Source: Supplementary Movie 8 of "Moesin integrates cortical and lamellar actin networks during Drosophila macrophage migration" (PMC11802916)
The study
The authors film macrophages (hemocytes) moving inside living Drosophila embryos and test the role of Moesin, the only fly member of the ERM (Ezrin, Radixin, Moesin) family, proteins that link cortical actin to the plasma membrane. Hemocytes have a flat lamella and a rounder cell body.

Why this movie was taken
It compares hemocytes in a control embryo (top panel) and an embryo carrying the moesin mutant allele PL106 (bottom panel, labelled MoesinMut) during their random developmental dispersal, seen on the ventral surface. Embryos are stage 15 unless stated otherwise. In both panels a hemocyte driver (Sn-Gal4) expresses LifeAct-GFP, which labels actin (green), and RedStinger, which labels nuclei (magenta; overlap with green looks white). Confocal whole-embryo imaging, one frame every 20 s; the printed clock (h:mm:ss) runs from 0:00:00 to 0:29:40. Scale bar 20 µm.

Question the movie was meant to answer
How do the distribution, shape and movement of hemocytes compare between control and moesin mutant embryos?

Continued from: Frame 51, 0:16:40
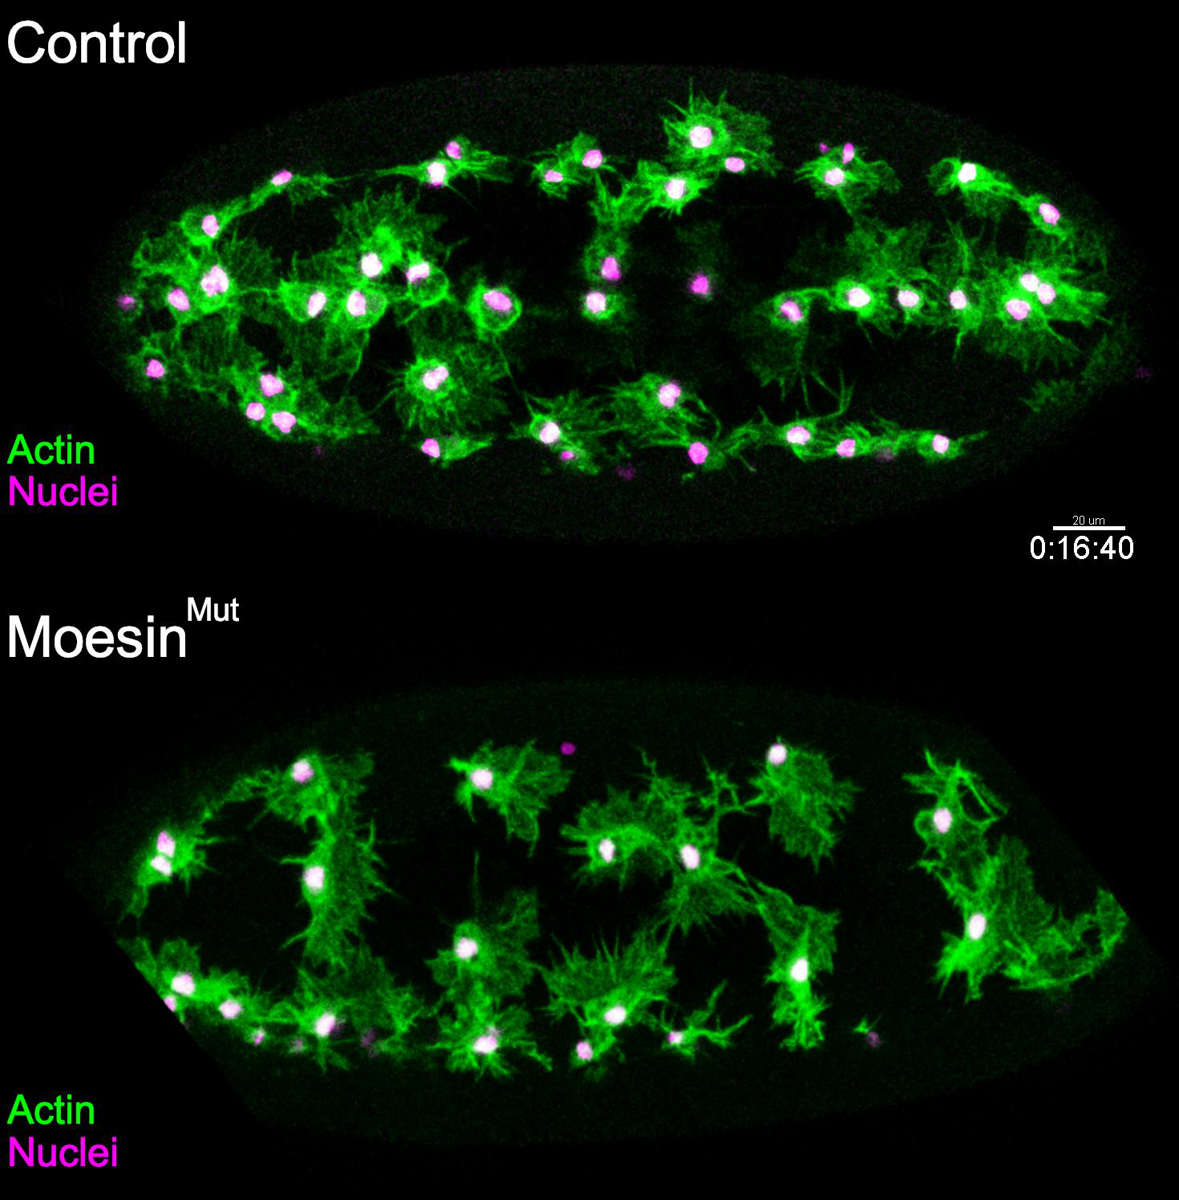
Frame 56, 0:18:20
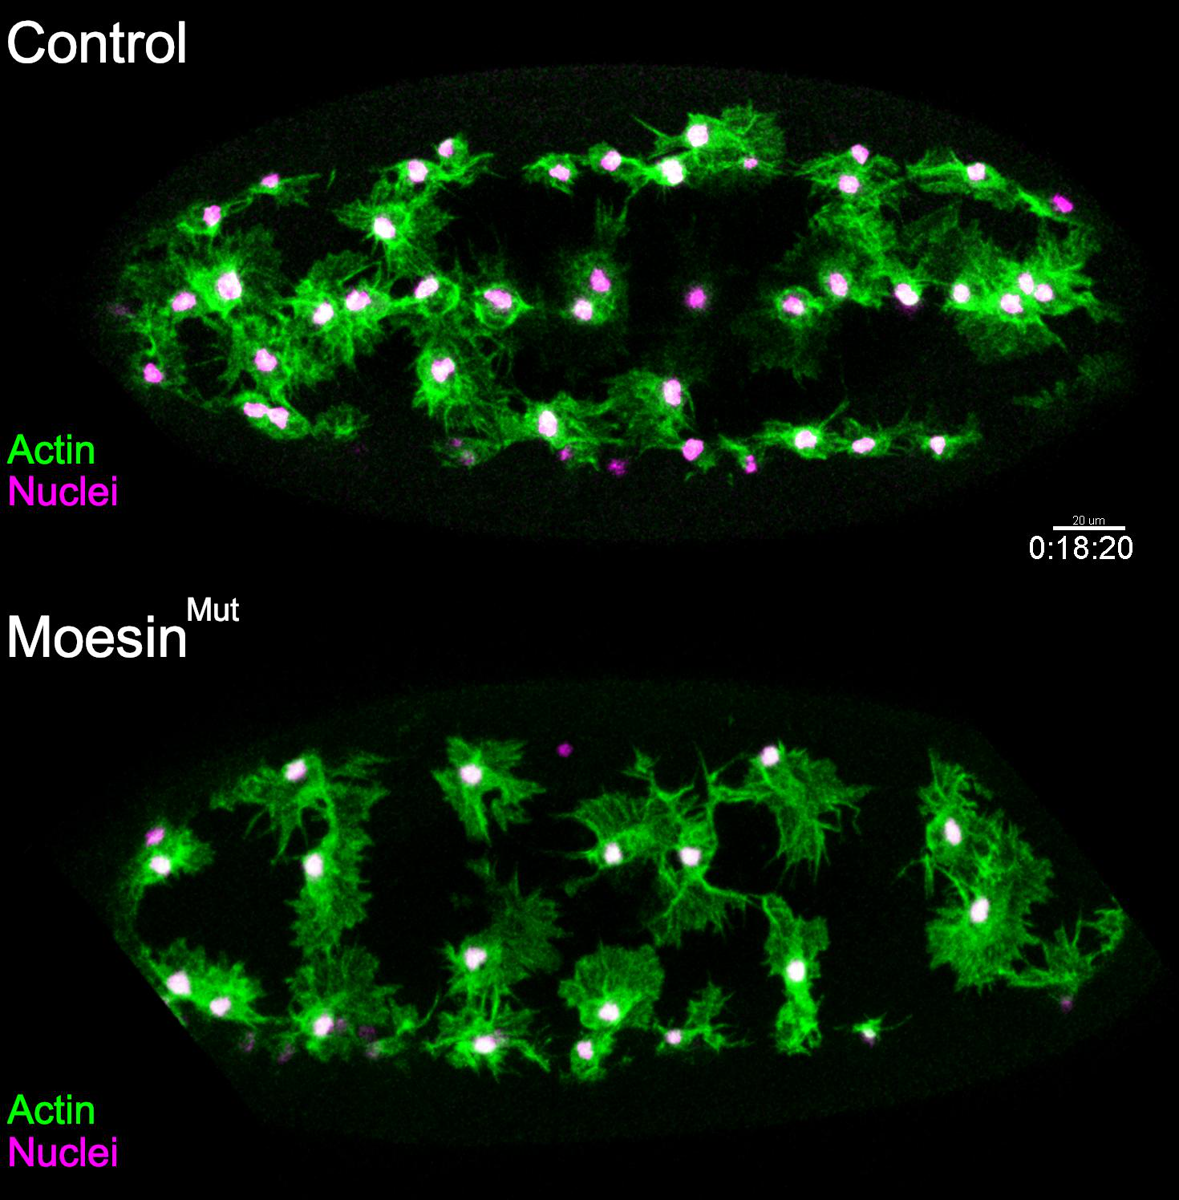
Control hemocytes are combining release with real travel. Near the head end, one leaves the midline trio and moves its nucleus about 11 µm steadily toward a flank, its lamella reaching the pair there. Mid-embryo, a midline cell's broad contact with a flank cell thins to a thread that just holds at the end. Over the last 40 s or so the midline nucleus drifts some 3 µm one way and the flank nucleus a similar distance the other. Pulling apart thus precedes full release, which argues against recoil as the trigger. The actin rim beside the trio nucleus stays closed as its cell links to a neighbouring fan. Contact is also gained toward the far end, where a midline cell moves about 6 µm and joins a flank pair through a dense lamella.

In the mutant, the two far-end cells draw about 7 µm closer under shared lamella, while their connection to an edge cell thins. Beside the many-armed cell, a spiky fan becomes smooth and rounded with little nuclear movement. The many-armed cell's arms narrow into taut-looking strands; its nucleus hardly moves now, though it has crept about 13 µm since the start, so protrusion remodelling and cell-body travel remain separable.

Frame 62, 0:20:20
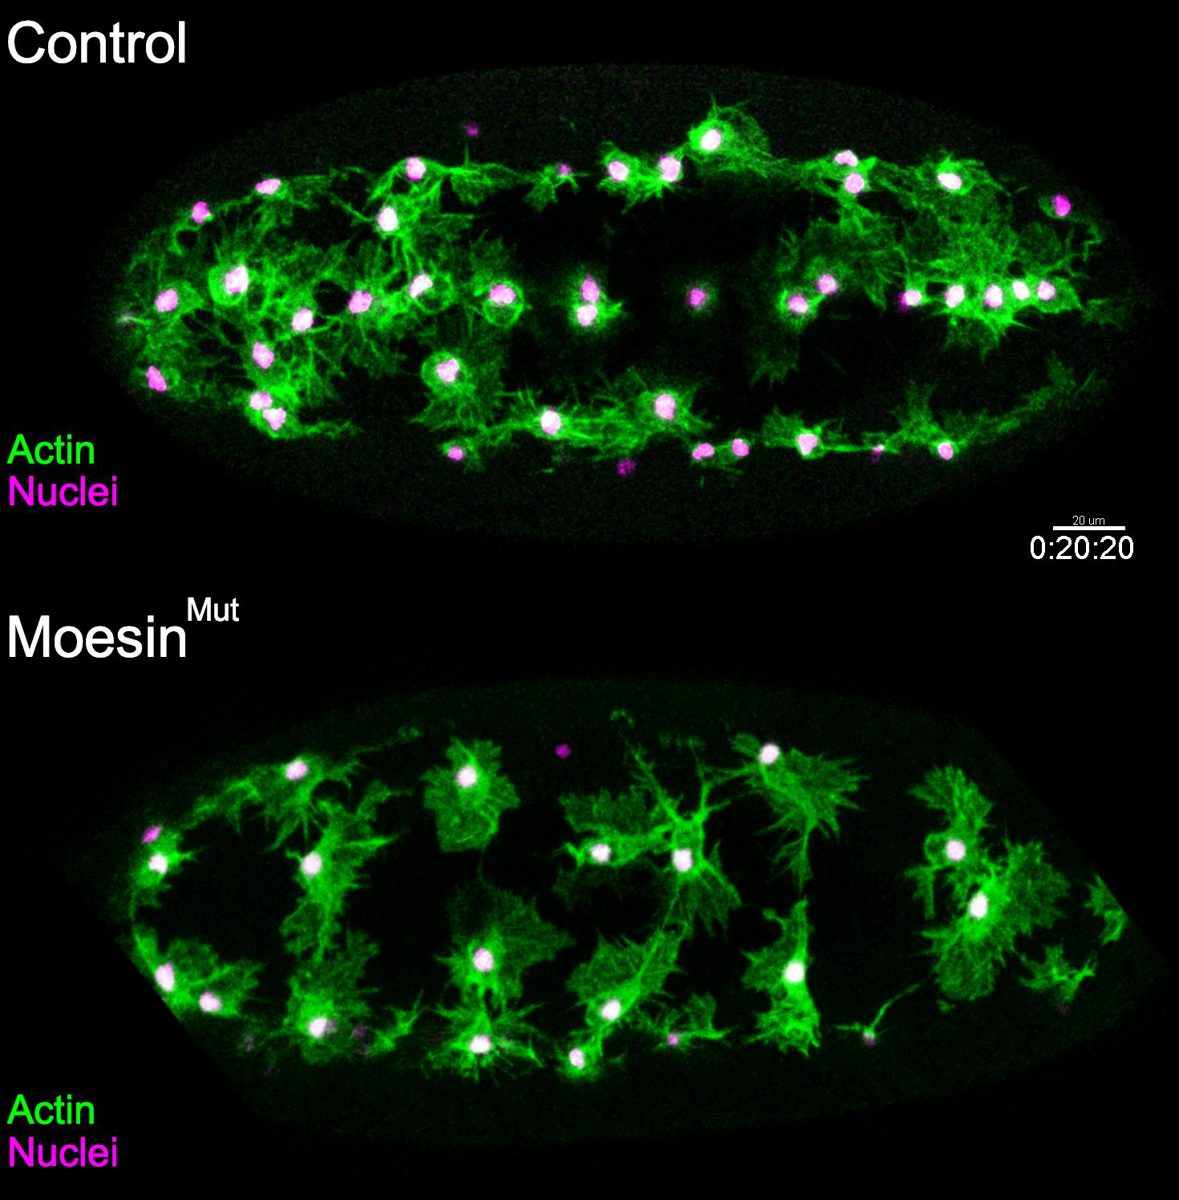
Actin tethers are being swapped between partners in both embryos, and cell bodies travel mainly in the control. Near the head end, one control nucleus moves about 7 µm from its trio neighbour as a rounded gap opens in their shared lamella. A midline cell loses its spiky bridge to the flank cell beside it, which then gathers actin around its body with little nuclear shift. One flank nucleus moves about 9 µm outward and dims, probably rounding the embryo's curve. Toward the far end, another moves about 8 µm along the flank as clustered midline cells shift their broad lamella to meet it. The trio cell's rimmed compartment stays closed and moves with its nucleus, as a structure inside that cell would.

In the mutant, the many-armed cell releases its strip-shaped partner, and the rounded fan elongates to meet it; no nucleus there moves over about 3 µm. The far-end pair closes by another 7 µm as its edge-cell link breaks. Without normal Moesin, cells still exchange partners with little travel.

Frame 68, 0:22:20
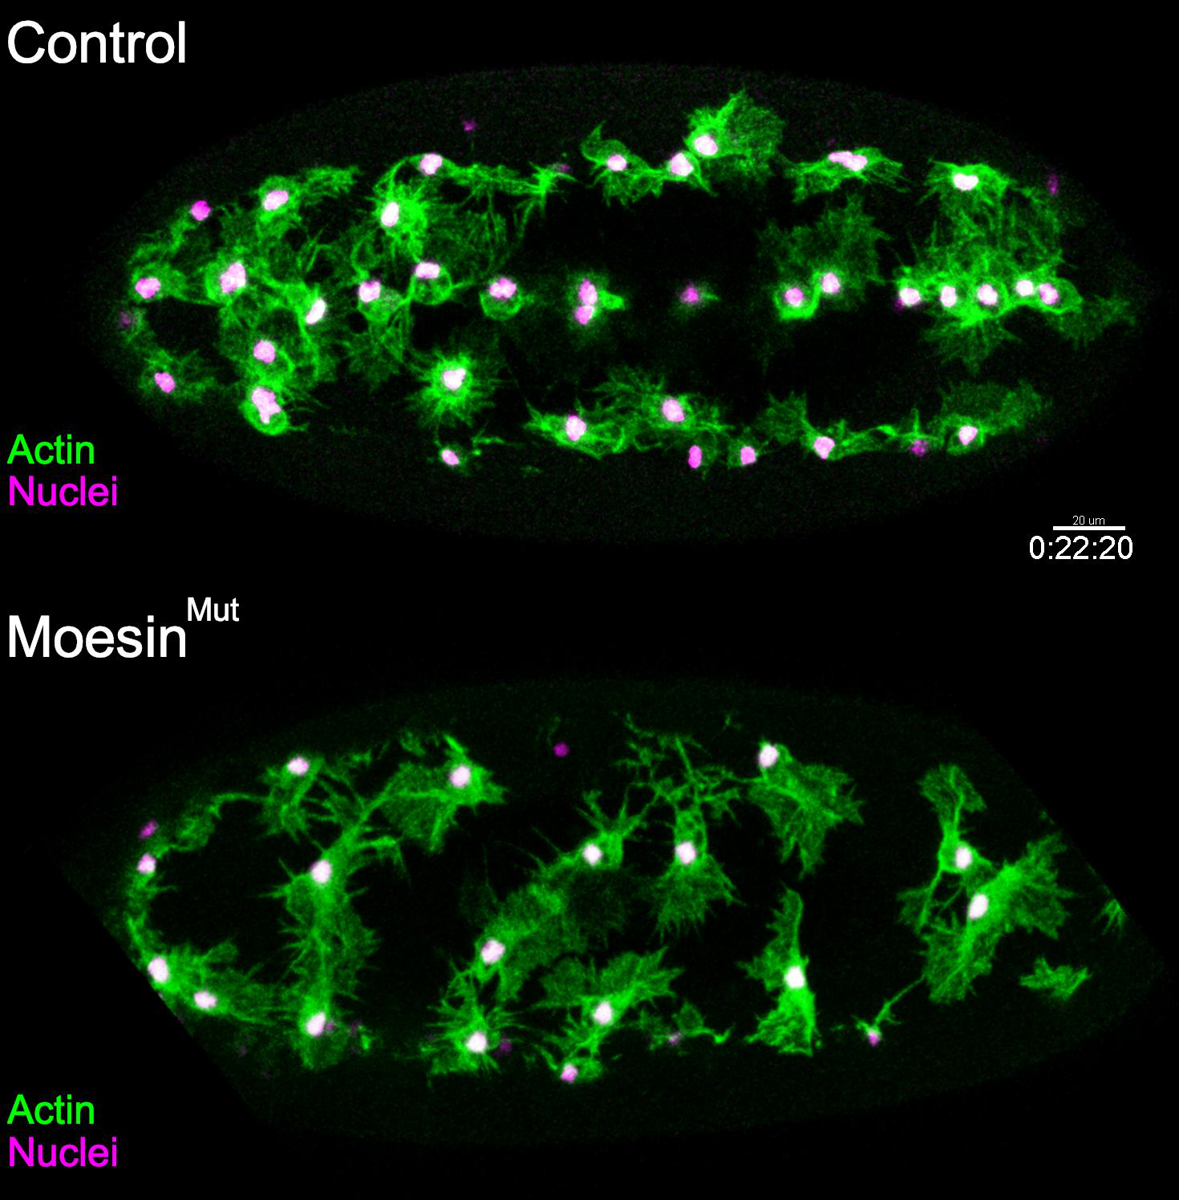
Contact exchange continues in both embryos, but it is coupled to cell-body travel mainly in the control. In a flank stack, one nucleus moves about 6 µm outward as the shared lamella with the midline parts. On the opposite flank, one hemocyte shifts about 7 µm along the axis away from its retracting rear, while another moves a similar distance obliquely toward the midline and spreads a fan. Nearer the head end, two cells swap long bundles for short radial spikes with little displacement, so release alone does not set travel. The trio cell's rimmed compartment stays closed with the nucleus pressed flat against it, so a vacuole is more plausible than a gap between cells.

In the mutant, the elongated fan loses its contact with the many-armed cell and respreads sideways. A central neighbour also detaches from that cell and links through a broad strip to another. Most of these nuclei move under 4 µm, suggesting that, without normal Moesin, vigorous lamellar turnover yields little cell-body advance here.

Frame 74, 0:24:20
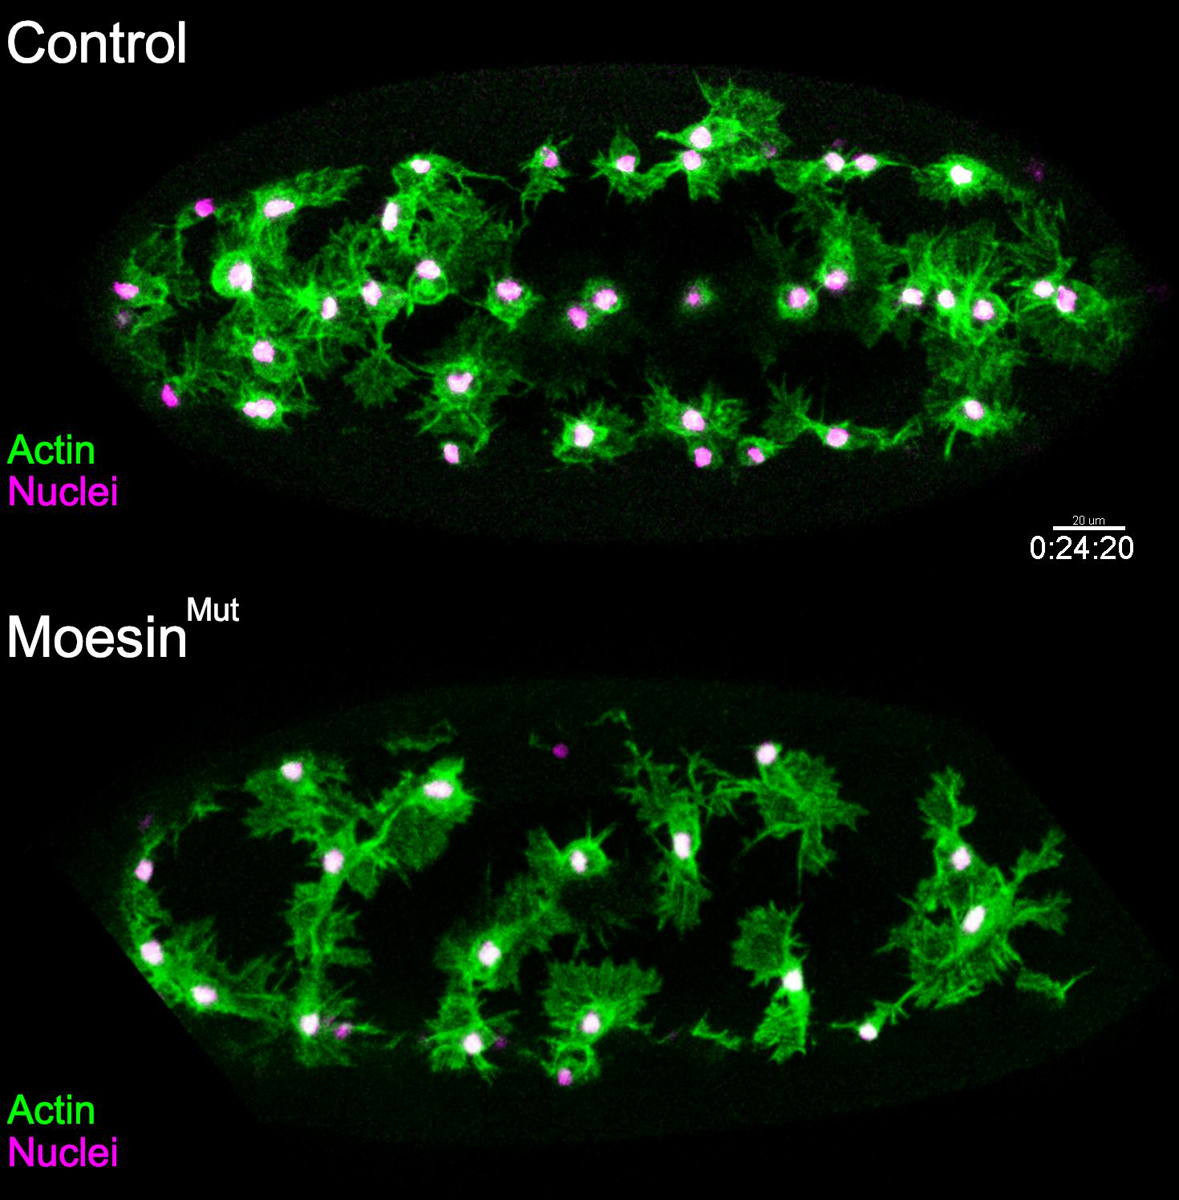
Bringing cells together and letting them go both involve cell-body travel in this interval. In the control, the far-end midline cluster splits into three cells and two as its middle nuclei separate by about 7–8 µm. Below it, on one flank, a hemocyte moves about 7 µm inward, mostly in the last minute, and meets the cluster's lamella. Elsewhere on that flank, two nuclei draw about 4 µm apart before their shared lamella has fully parted; one cell then gathers actin around its body. Parting before release again argues against recoil alone.

In the mutant, a flank hemocyte and its inner neighbour near one end converge by about 11 µm along a thick actin link, the flank nucleus travelling about 6 µm and the inner one about 5 µm, mainly late on. Contraction or directed crawling could explain this, so both cell bodies can still advance without normal Moesin. Yet another mutant cell turns a tapered arm into a rounded fan with its nucleus still, and the many-armed cell only narrows, so spreading without travel also persists.

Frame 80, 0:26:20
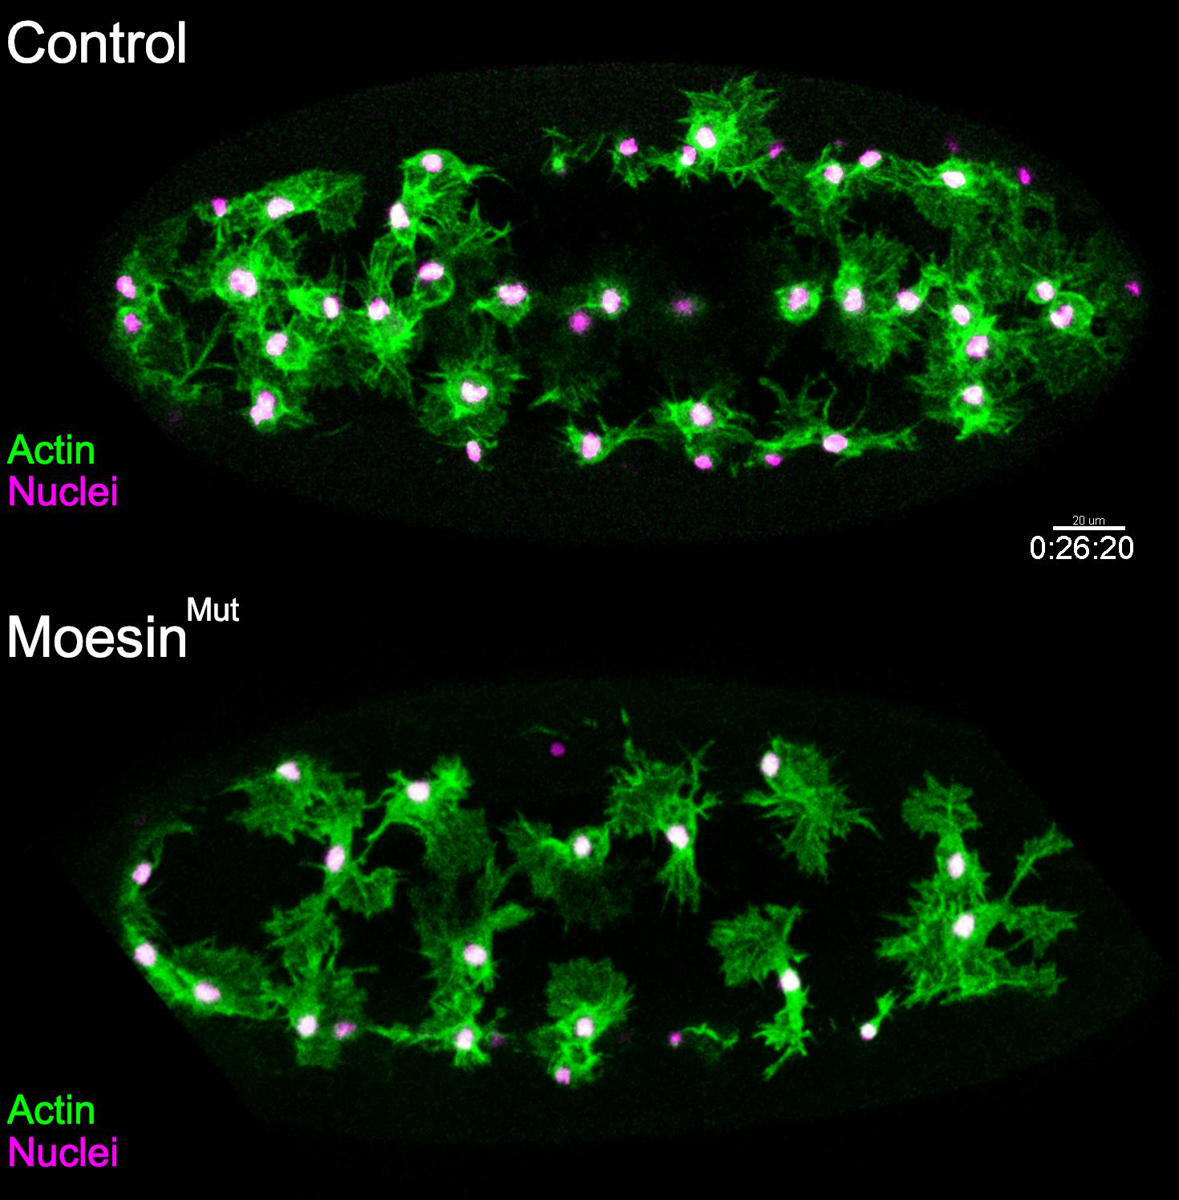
Control hemocytes gain contacts through cell-body travel in one place and mainly through lamellar reshaping in another. At the far end, one cluster cell's nucleus moves about 10 µm toward the flank while the flank nucleus advances about 4 µm to meet it, and the gap between them fills with dense actin, consistent with mutual crawling or pulling. Along the same flank, a compact hemocyte shifts only about 4 µm but becomes elongated and builds an actin bridge to its neighbour. On the opposite flank, a cell withdraws a long arm while the hemocyte it pointed toward fades, probably leaving focus.

In the mutant, the converging flank cell closes another 6–7 µm although its thick link has frayed into thin arms, so contraction of that link alone is a weaker explanation. It also spreads lamella toward a central cell. That cell loses its broad strip to its previous partner, and their nuclei part by about 5 µm, mostly through its own movement. Other mutant lamellae narrow or spread with nearly still nuclei, so contact exchange without normal Moesin remains vigorous but travel is variable.

